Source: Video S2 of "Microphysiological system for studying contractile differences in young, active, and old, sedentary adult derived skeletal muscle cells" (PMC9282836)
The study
The authors build 3D human skeletal muscle bundles (myobundles) in perfused PDMS microfluidic chips with platinum electrodes. The CD56+ muscle precursor cells come from thigh muscle biopsies and are pooled from five young, active or five older, sedentary men. Cells in collagen-Matrigel condense around two 1 mm PDMS posts, are differentiated, and are stimulated electrically for 30 min a day for 5 days.

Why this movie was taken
The text cites it for bundles from the older, sedentary donors during electrical stimulation (3 V, 2 ms pulses, set to 2 Hz; the authors say about 2.8 Hz was delivered) at about day 17. The caption gives no detail, so the stimulation phase is inferred from the text. Single panel, label-free transmitted light, greyscale, no fluorescent marker. The dark tissue is the bundle; the round bright object at lower right is taken to be a PDMS post. The methods give 10 frames per second and 40 s recordings, but the printed clock runs from 0:00:00 to 0:00:56. Scale bar 1000 µm.

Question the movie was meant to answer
Does the bundle move during stimulation, and if so where, how much and with what timing?

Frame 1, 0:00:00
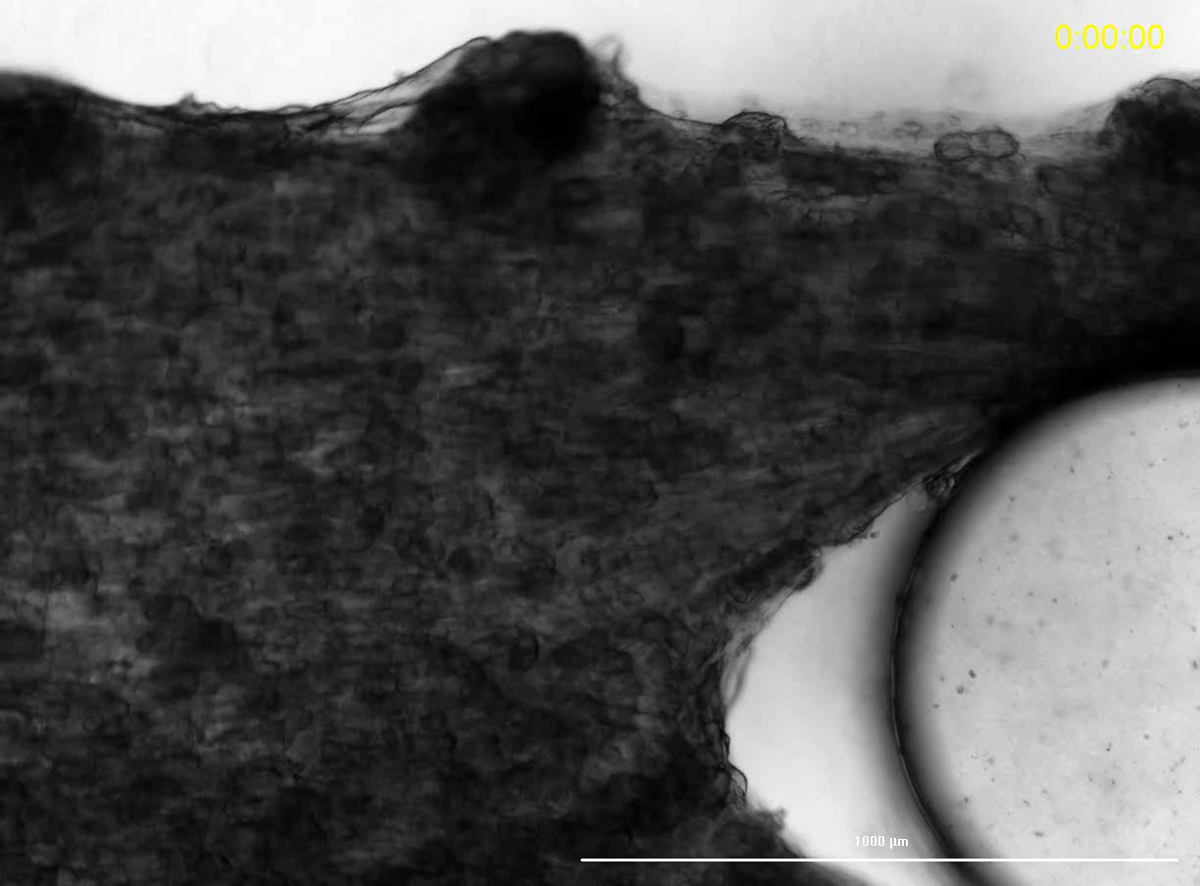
The bundle is a compacted muscle tissue held under passive tension by its anchor, and a single frame cannot tell whether it is resting or in mid-twitch. Precursor cells from older, sedentary men have pulled the collagen-Matrigel in around the posts and, by about day 17 of this protocol, should largely have fused into multinucleated myotubes. Fine, roughly parallel texture runs along the bundle and converges where the tissue wraps the post, as expected if tension has aligned cells and matrix. The tissue is too thick and dense to resolve single myotubes or sarcomeres. Its free margin is uneven, with dense lumps, probably cell-matrix aggregates, bridged by thin strands; a gap separates the inner margin from part of the post.

In skeletal muscle generally, each pulse depolarises the membrane, Cav1.1 triggers RyR1 to release stored calcium, and calcium binding to troponin lets myosin pull on actin; SERCA then pumps the calcium back and the fibre relaxes. At 2–2.8 Hz, pulses arrive every 360–500 ms, so competent myotubes should give separate or partly fused twitches. The movie tests whether enough of them shorten together to move the bundle. Because the post resists shortening, force may exceed what visible movement suggests.

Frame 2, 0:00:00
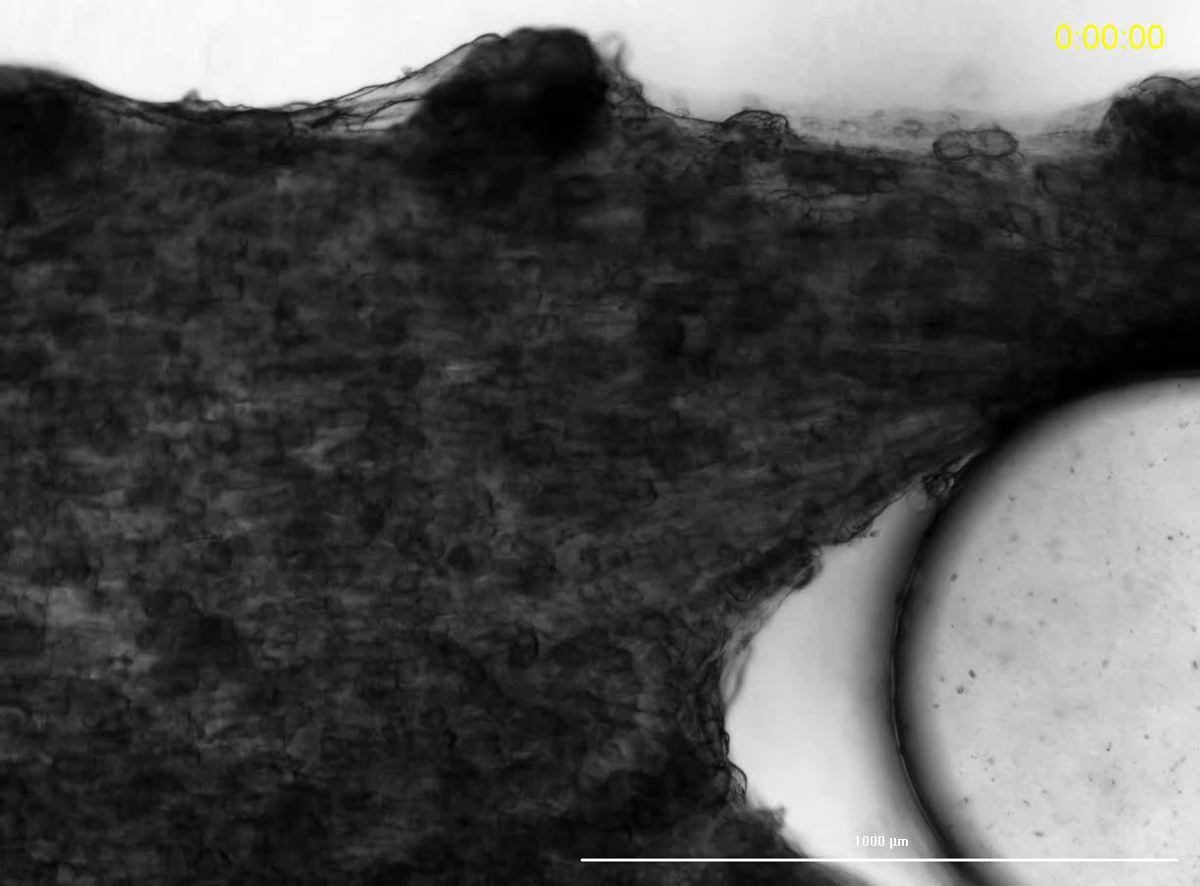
The bundle has probably twitched or is recovering from one: within the same clock second, the tissue farther from the post shifts about 6–7 µm outward. The free margin and its strands also slide about 7 µm toward the post, but the deeper texture hardly moves in that direction. The shift fades toward the anchor: about 3 µm at the inner margin facing the gap, 1–1.5 µm where tissue wraps the post, nothing measurable in the post itself, which rules out stage drift.

Many myotubes acting together would explain a coherent shift this fast; slow matrix compaction would not. Outer and deeper tissue move outward by similar amounts, so the bundle is swinging as a whole about its anchor rather than simply thickening at constant volume, which would push its two sides apart. Two frames cannot settle the phase: the tissue could be contracting, recoiling as it relaxes, or being carried by a contraction out of view or by fluid flow. Recurrence at about the pulse interval would favour pulse-driven contraction.

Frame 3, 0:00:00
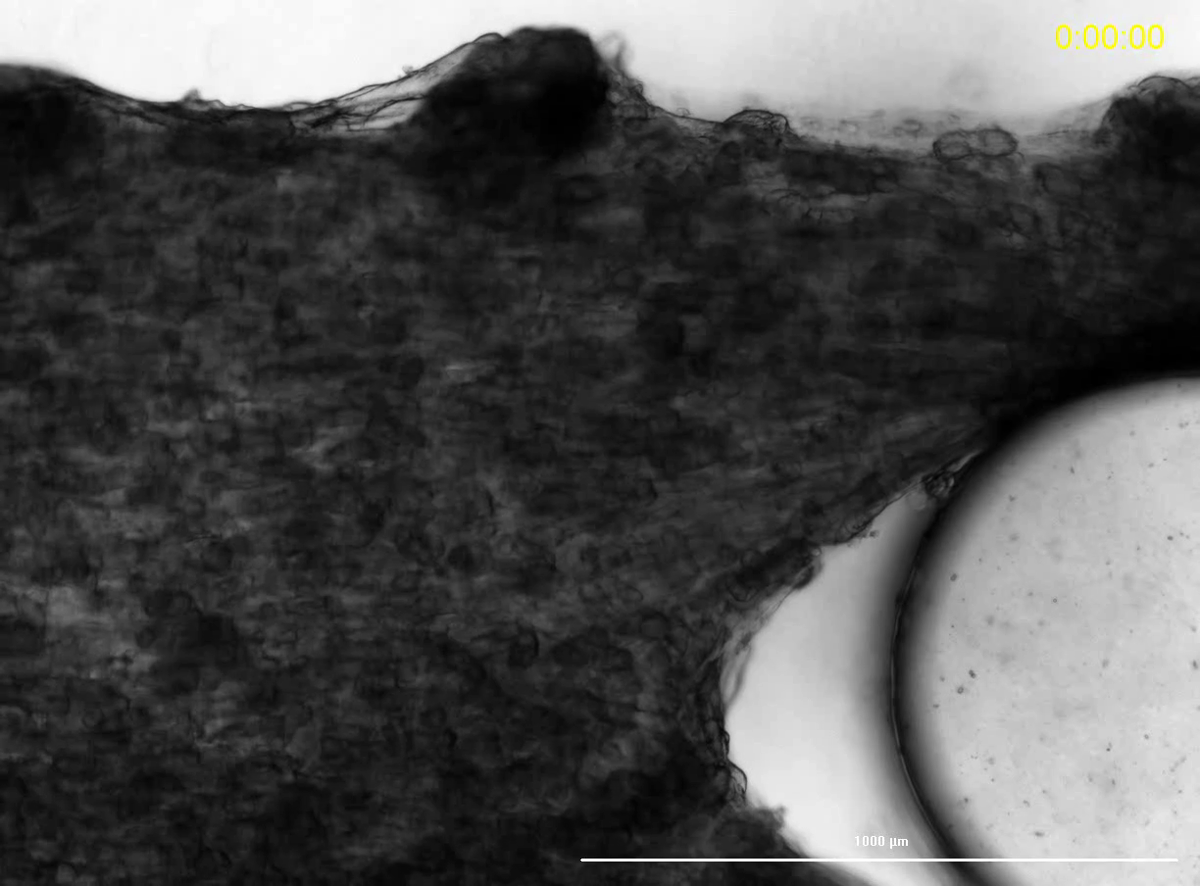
The bundle is settling: the freer tissue moves only about 1 µm further in the direction it was already going, outward and, at the margin, slightly toward the post. That is about a seventh of the previous step. The post does not move, and the inner margin beside it shifts by about half a micrometre.

A large step followed by a small one in the same direction means that the motion is decelerating toward a stopping position, which argues against steady drift or sustained flow. Two readings remain. The tissue may be ending a relaxation, with most calcium already returned to the stores by SERCA and stretched matrix bringing the bundle gently to rest. Alternatively, the myotubes may be near peak shortening, where cross-bridge force balances the elastic pull of matrix and anchor. Slow settling fits the end of relaxation a little better, but three frames do not prove it. The clock's one-second steps cannot time the pause.

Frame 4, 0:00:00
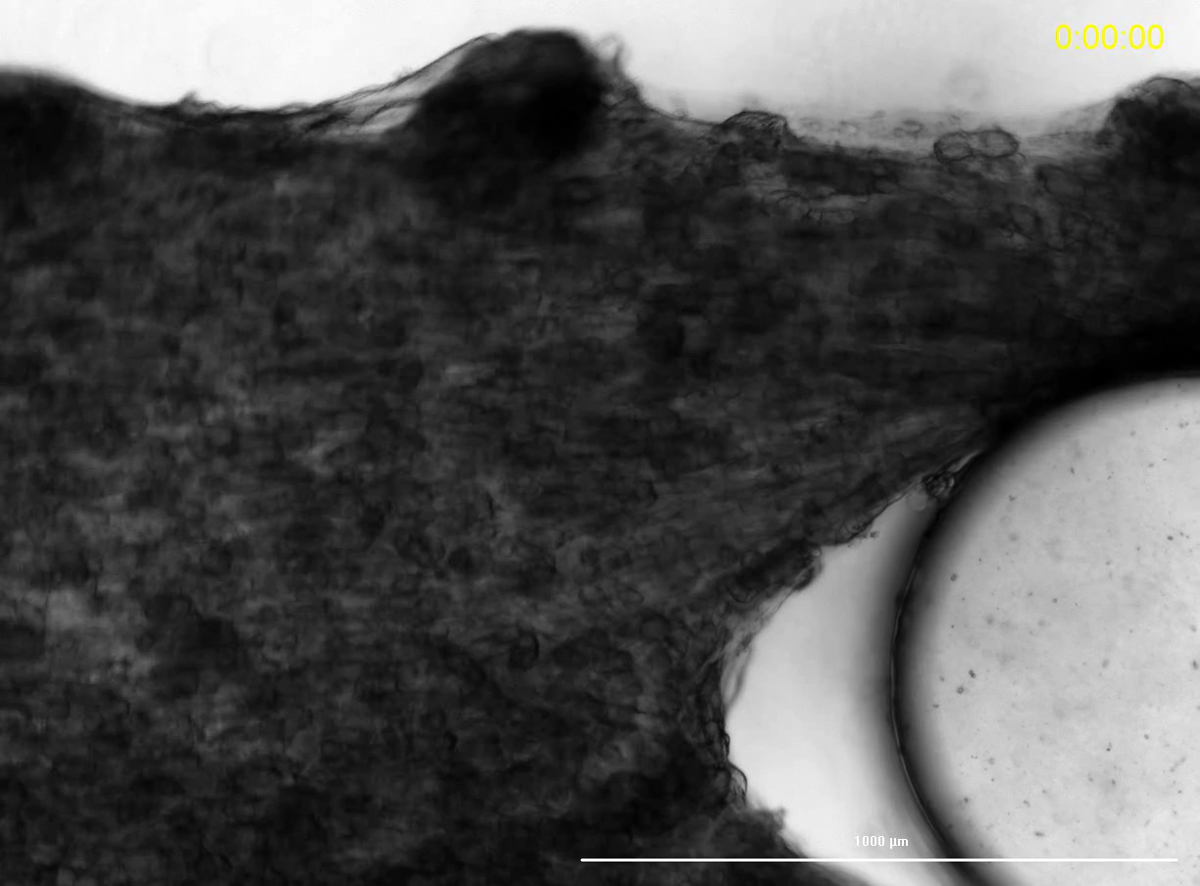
The bundle reverses and is probably contracting: in one frame the freer tissue moves about 6 µm back inward, and the outer margin slides about 8 µm away from the post. Inward displacement is much the same from the free margin to the bundle's midline, while the slide away from the post is largely confined to the outer margin. Movement fades toward the anchor, to about 2–3 µm at the inner margin and 1 µm on the post, which itself does not move.

A reversal argues against one-way drift or steady flow and supports cycles of contraction and relaxation in many coupled myotubes. Margin and strands smear while the post stays sharp, so the far tissue was probably moving quickly during the exposure, although tilting out of focus could contribute. A fast inward stroke after a slow outward settling is what a twitch should look like: calcium release switches cross-bridges on quickly, whereas reuptake and elastic recoil take longer. On this reading the outward pause was rest. One reversal does not establish pulse timing.

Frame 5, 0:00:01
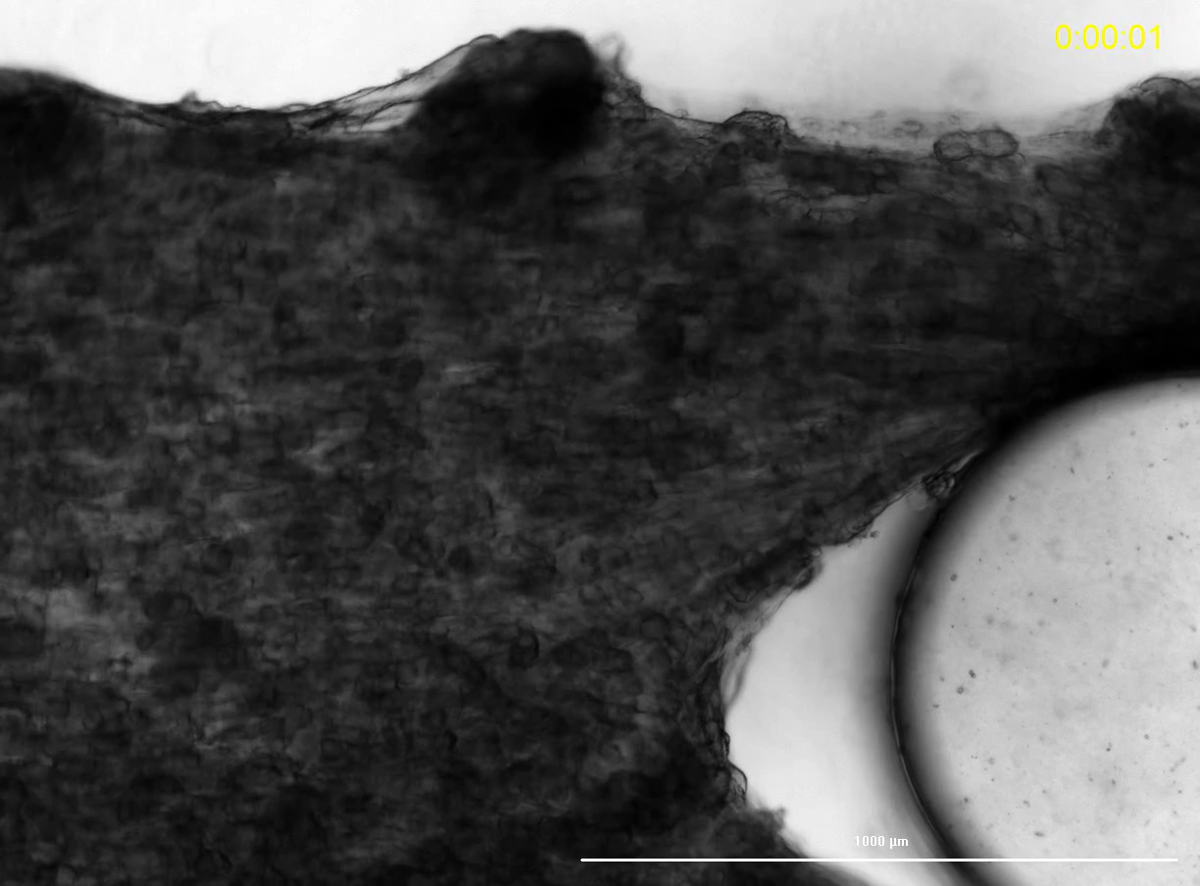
The bundle has begun to relax: the freer tissue moves about 2–2.5 µm back outward, and its margin about 4 µm toward the post. It still lies about 4 µm inward of its earlier outward position, so it is partway back rather than at rest. The post remains still.

The strands and margin are sharper than in the previous frame, so the tissue is moving more slowly or tilting less, although it has not fully sharpened. A slower outward return after a blurred inward stroke fits SERCA lowering calcium, cross-bridges detaching and stretched matrix drawing the tissue back. It strengthens the reading of inward as contraction and outward as relaxation, although the peak of the twitch probably fell between samples and was not itself caught. The change to clock second 1 does not show that a full second elapsed.

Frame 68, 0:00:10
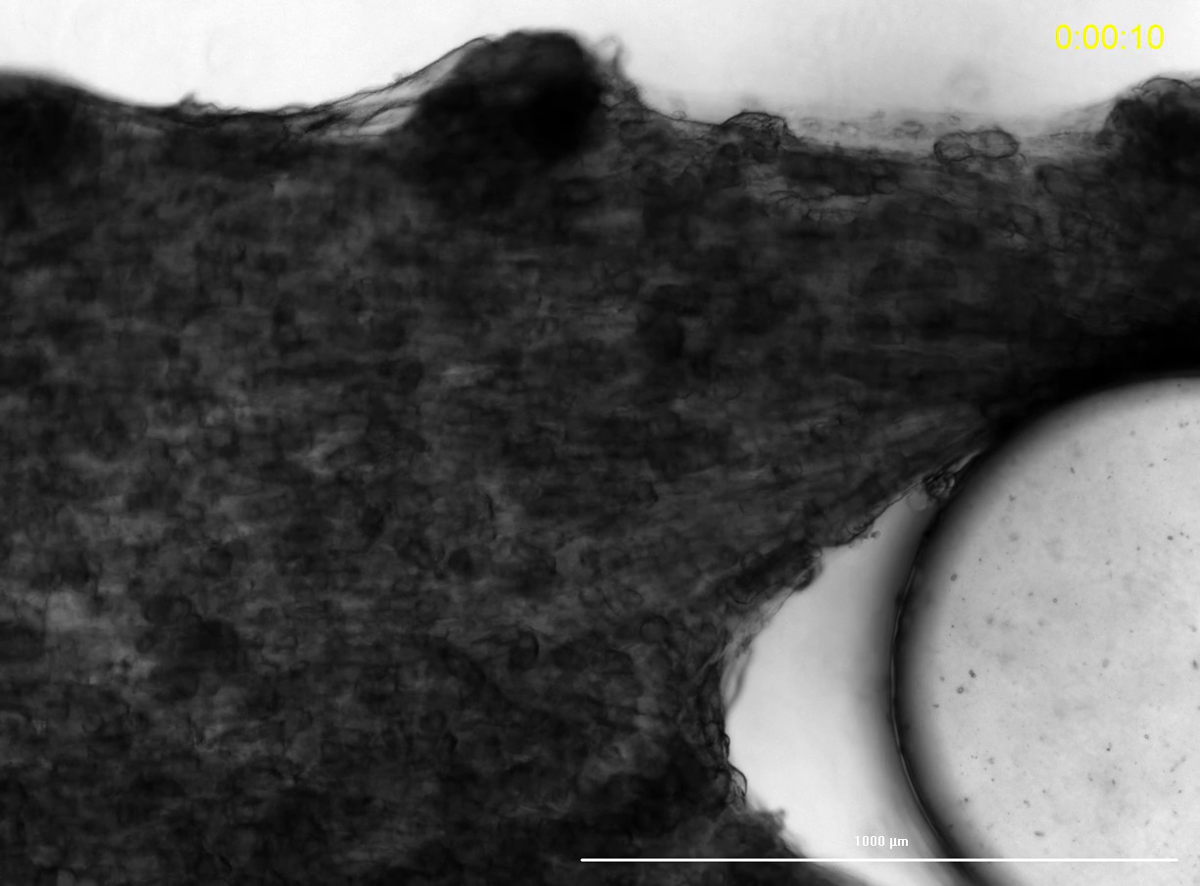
The bundle twitches steadily and relaxes almost fully between twitches, with no loss of amplitude over about nine clock seconds. The freer tissue is caught in a twitch, about 8 µm inward of its position one frame earlier; its blurred margin has slid about 10 µm away from the post, the deeper texture only about 2 µm. Between twitches the tissue returns to within about 1 µm of its first resting position, so net compaction is very small.

The cycle is asymmetric. Successive twitches sampled at different moments show the inward stroke taking under a fifth of a cycle, the return about twice as long, and then a rest of roughly 40% of the cycle. That fits fast calcium release and slower SERCA uptake with elastic recoil, and identifies the inward state as the twitch. Myotubes beyond the field are probably helping to pull this tissue.

Twitches recur every 3.57 frames. The printed clock advances about seven frames per second, giving nearly 2 Hz, the set rate; 10 frames per second would give 2.8 Hz. Such regularity favours pacing, but without an unstimulated interval spontaneous contraction is not excluded.

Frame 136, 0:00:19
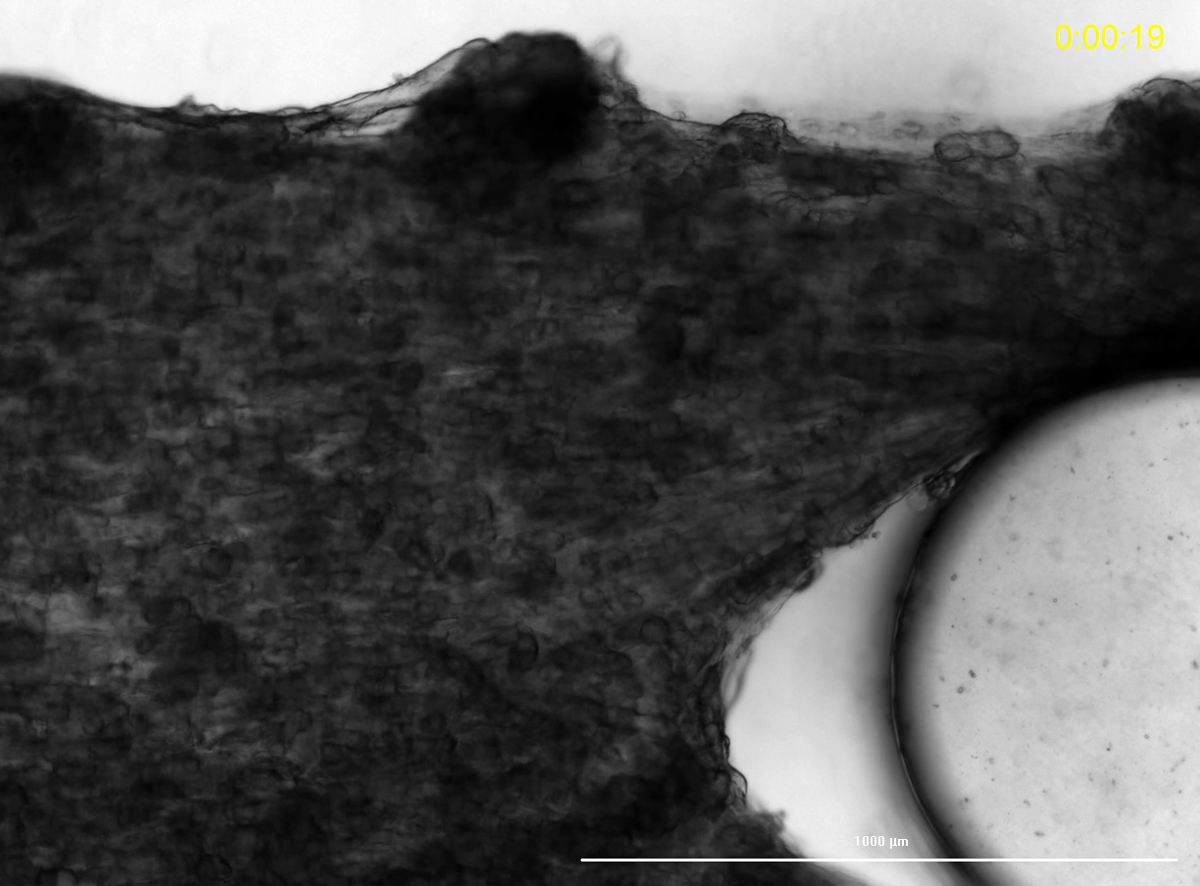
The bundle goes on twitching after about 19 clock seconds, with no visible fatigue, contracture or tearing. The freer tissue swings 8–10 µm from rest to the peak of each twitch, the same swing as in the first seconds, and its resting position has crept inward by only about 1.5–2 µm. The tissue on the post moves 1–2 µm and the post does not deflect with the twitch.

The tissue is now caught near the turning point of a twitch, about 2 µm further inward than in the previous view, but with sharp margin and strands. Cross-bridge force there balances elastic recoil and the tissue is momentarily slow. Blur is strongest during the fast inward stroke and weaker during the return, so it marks movement rather than the contracted state itself, although tilt may add to it.

The twitch rhythm is unchanged, and each cycle still contains a distinct rest. SERCA is probably clearing enough calcium for separate twitches at this rate, rather than letting them fuse, although no calcium was imaged. Pulse-driven contraction remains likely but not proven.

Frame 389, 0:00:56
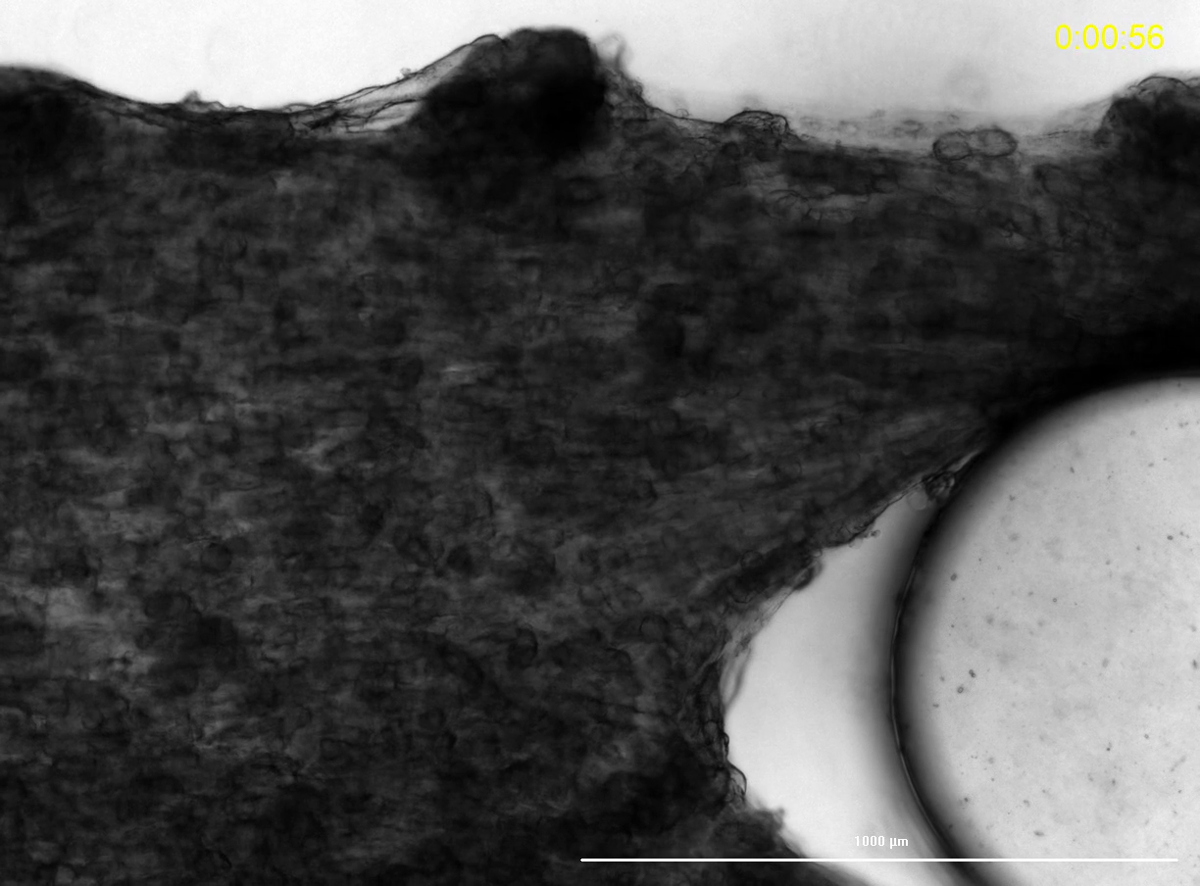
The bundle is still twitching and relaxing at 56 clock seconds, with no loss of amplitude. The freer tissue is back near rest, about 7–10 µm outward of the previous view, its outer margin about 9 µm nearer the post. One frame earlier it was at a twitch peak, nearly 11 µm further inward, and the last peaks come three to four frames apart. More than 100 twitches have now occurred, so calcium release and reuptake probably still keep pace, but steady displacement does not prove steady force.

From about 48 to 54 s the bundle seems to shift further inward and twitch irregularly. This is not a physiological event: the recording is damaged there, with tissue broken into displaced blocks, the clock stuck and then garbled, and frames missing. Inward peaks still recur through it, and the tissue reappears at its earlier resting position as soon as the picture recovers.

The cycle of 3.57 frames is 2.0 Hz by the clock and 2.8 Hz at 10 frames per second. The set and reported rates may therefore be one rhythm read on two time bases. It supports pacing of older-donor muscle, though without a pulse marker spontaneous contraction is not excluded.

